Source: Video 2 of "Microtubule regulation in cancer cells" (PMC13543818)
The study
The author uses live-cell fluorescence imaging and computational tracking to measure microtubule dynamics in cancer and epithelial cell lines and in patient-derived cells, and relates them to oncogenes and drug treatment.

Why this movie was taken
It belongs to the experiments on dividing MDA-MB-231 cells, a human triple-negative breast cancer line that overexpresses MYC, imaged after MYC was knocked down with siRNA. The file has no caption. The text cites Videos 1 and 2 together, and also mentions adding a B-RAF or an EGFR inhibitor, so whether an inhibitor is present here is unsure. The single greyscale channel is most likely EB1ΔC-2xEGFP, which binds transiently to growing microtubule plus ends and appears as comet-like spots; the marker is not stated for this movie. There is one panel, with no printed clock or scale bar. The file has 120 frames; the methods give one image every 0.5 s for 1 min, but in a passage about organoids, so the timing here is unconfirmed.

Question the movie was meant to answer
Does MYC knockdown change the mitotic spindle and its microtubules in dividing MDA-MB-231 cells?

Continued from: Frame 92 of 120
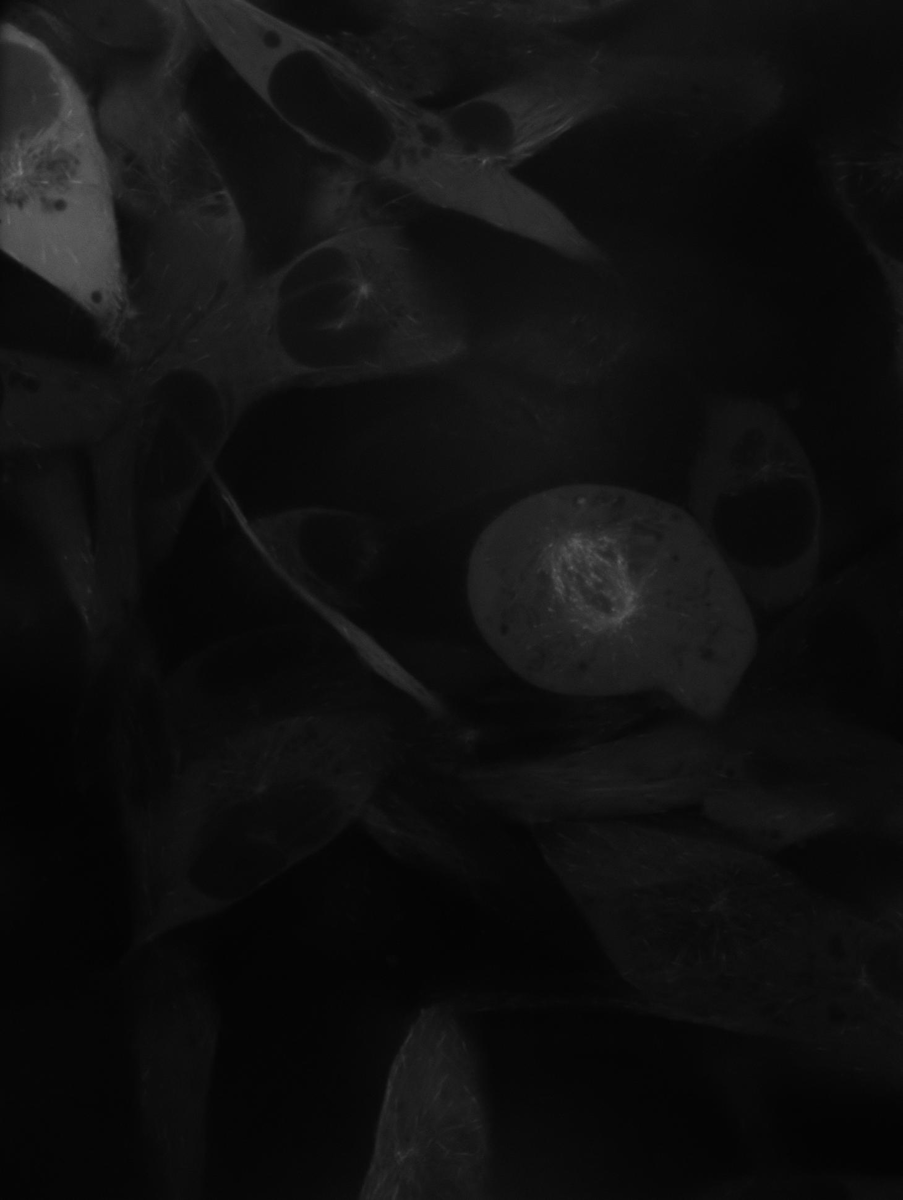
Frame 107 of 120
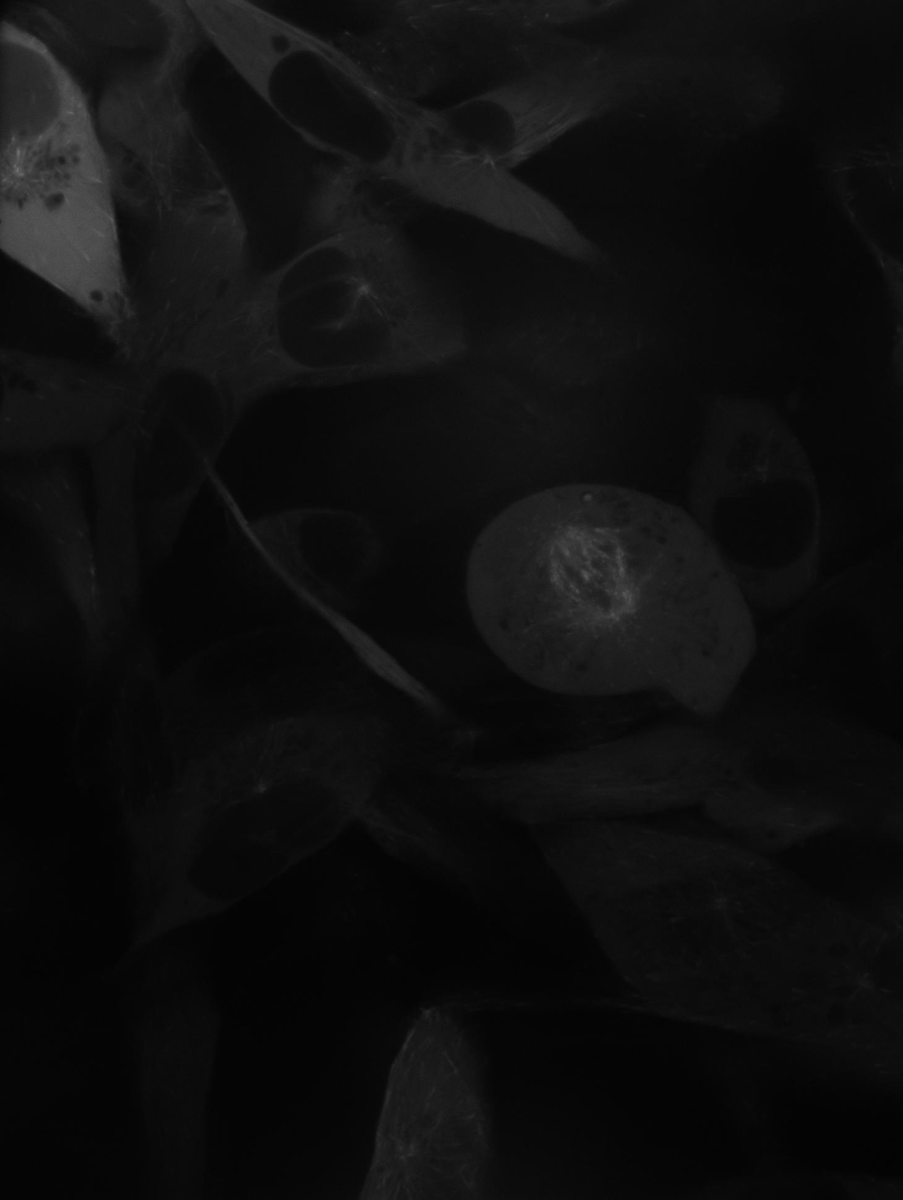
The spindle remains pre-anaphase, and its growing ends keep turning over without separating into halves. Its swing stops soon after the interval begins and has started to reverse by a few degrees by the end, while it drifts by only about 3% of its length. The elongated gap is subdivided again by short streaks of marker, and the end away from the extension stays broad. Fewer comets stand out around the dense end, but this alone does not show reduced nucleation. The extension keeps shortening slowly, which fits gradual retraction of a remaining process, although retraction has not rounded the cell.

In interphase, a compact focus emerges beside the nucleus of the flat cell nearest the thin process's tip, late in the interval, and the array centre in the lowest cell becomes clearer. These are probably existing centrosomes entering the focal plane. In the cell with strands over its nucleus, both strands keep the same prominence while comets around the centrosome come and go, as expected for a lasting structure such as a fold or groove in the nuclear surface rather than individual growing ends.

The round body in the elongated cell has moved slightly back toward the nucleus, which fits back-and-forth transport or drifting cytoplasm better than steady dynein pulling.

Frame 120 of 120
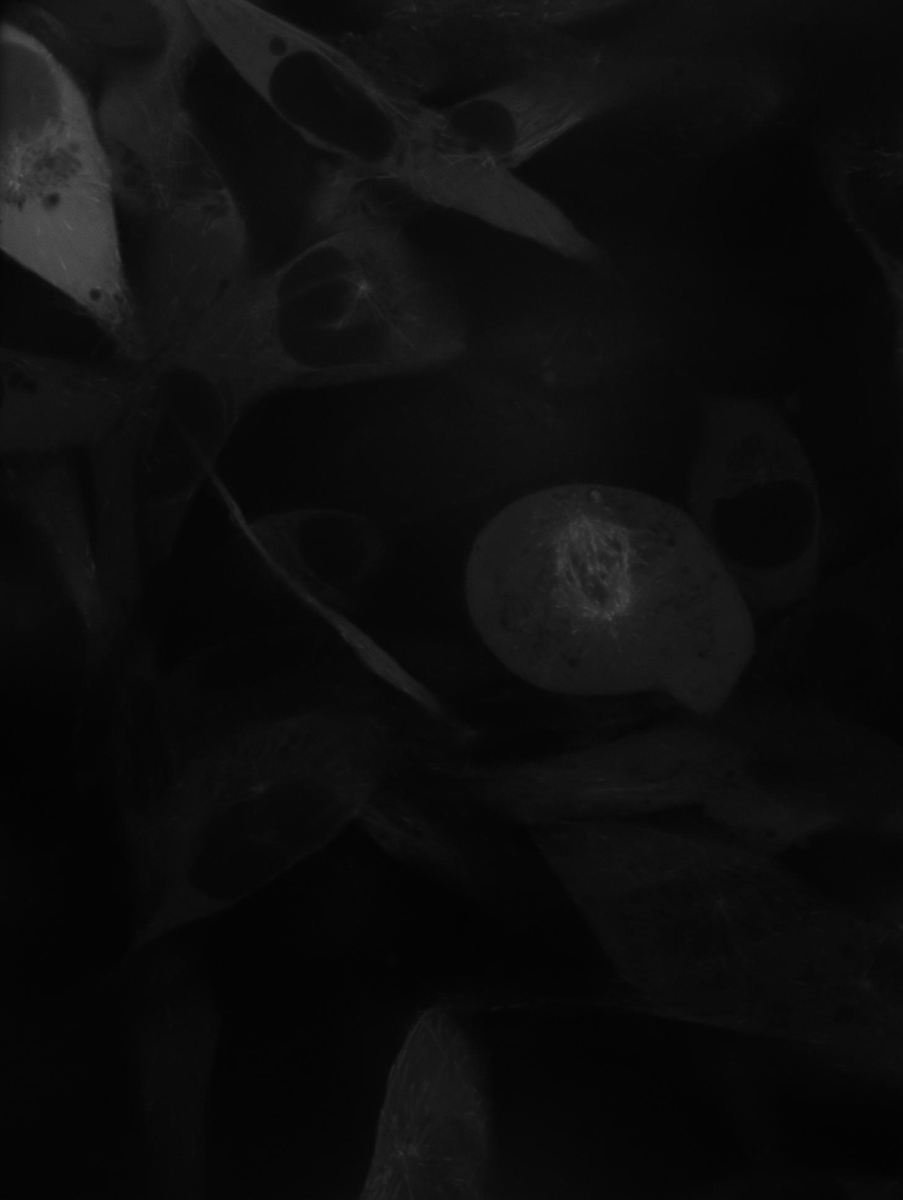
The spindle ends the movie still pre-anaphase, with growing ends turning over in one undivided structure that is still moving. It swings back by about 13°, pivoting on the dense end, so the far end moves toward the cortex opposite the extension. Comets run in lengthwise streaks along both flanks and between narrow dark gaps. Vesicles in the cytoplasm now circulate in the opposite sense to the earlier swing, so this is real rocking, although some vesicles also blur and a small focus change may add to it. Alternating astral pulls by cortical dynein could rock a spindle in this way. The earlier slant was therefore not a lasting reorientation. The extension is now visibly shorter than at the start, so slow retraction continues while the spindle moves.

The centrosomal focus that had emerged in the flat cell near the process tip sharpens briefly and then fades, which supports focus rather than new nucleation. Over the neighbouring nucleus, both strands persist unchanged.

Across roughly a minute, if frames are 0.5 s apart, the spindle keeps nearly the same length while its tips are replaced, and it shifts by nearly half that length, from beside the extension past the cell's middle. Any effect of MYC loss needs control spindles and measured comet speeds.

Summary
The marker, probably EB1ΔC-2xEGFP, binds new tubulin at microtubule plus ends, so each comet marks growth. Flat interphase cells grow radial arrays from centrosomes, while the rounded mitotic cell concentrates growth in a compact spindle whose tips turn over throughout. Times assume 0.5 s per frame. At 0 s (frame 1) one pole was sharply focused beside a pointed extension. The spindle began to move at about 5 s (frame 10), travelled fastest at about 12 s (frame 25) and slowed sharply by about 14 s (frame 29), near the cell's middle. It then paused, drifted slowly on, swung by about 19° by 46 s (frame 92) and swung partly back by 60 s (frame 120). In total it moved nearly half its own length, about a fifth of the cell's width, at almost constant length, while the main cell outline barely moved. The extension held its length until about 30 s (frame 62), then shortened slowly. The spindle never divided into separating halves. Dimming throughout is mainly bleaching.

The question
This movie does not answer whether MYC knockdown changes the spindle, because it has no control cells, no readout of MYC level, and possibly an inhibitor present. It describes one spindle under the treatment. Plus-end growth is dense throughout, so it is not abolished. The spindle starts with one focused pole and one broad end, and both ends look broad later. It is also mobile. In HeLa controls the metaphase spindle moved only minimally, and large oscillations followed excess cortical NuMA and dynein (PMC6599018), so mobility is worth measuring. It cannot be assigned to MYC loss: spindles in two other movies of the paper, whose treatments are not stated, also move; one rocks by about 30° with both poles well focused, and one travels and turns. No anaphase appears, but about a minute is too short to call it delay or arrest. An answer needs comet speed, lifetime and density, spindle length, pole focus, displacement and rotation in many control and knockdown cells.

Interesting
First, the spindle moves as a whole, at its peak about as fast as interphase comets grow, whatever the true frame interval. It passes the cell's middle and ends off-centre on the other side, so simple centring does not explain it. Vesicles circulate around it, so I am confident the movement is real. The cause is a guess: cortical dynein pulling astral microtubules, or microtubules pushing from the cortex near the extension. Fast three-dimensional imaging with labelled centrosomes and chromosomes, plus dynein inhibition or laser cutting of astral microtubules, would tell.

Second, strands from one interphase centrosome cross the dark nuclear area from frame 1 to frame 120 with almost constant prominence, unlike comets, which come and go. They may be grooves or folds in the nuclear surface that hold cytoplasm and microtubules. Their persistence is clear; the folds are a guess. Lamin labelling, z-stacks and brief nocodazole treatment would test this.

Third, the mitotic cell keeps its extension while the spindle moves away from it, and most of the shortening comes after the fast movement. Retraction fibres normally guide spindle positioning in other cells (PMC7614879), so a remaining adhesion might bias the spindle. The order is clear, a causal link unknown. Imaging integrins and actin, then cutting the extension by laser, would test whether the spindle responds.

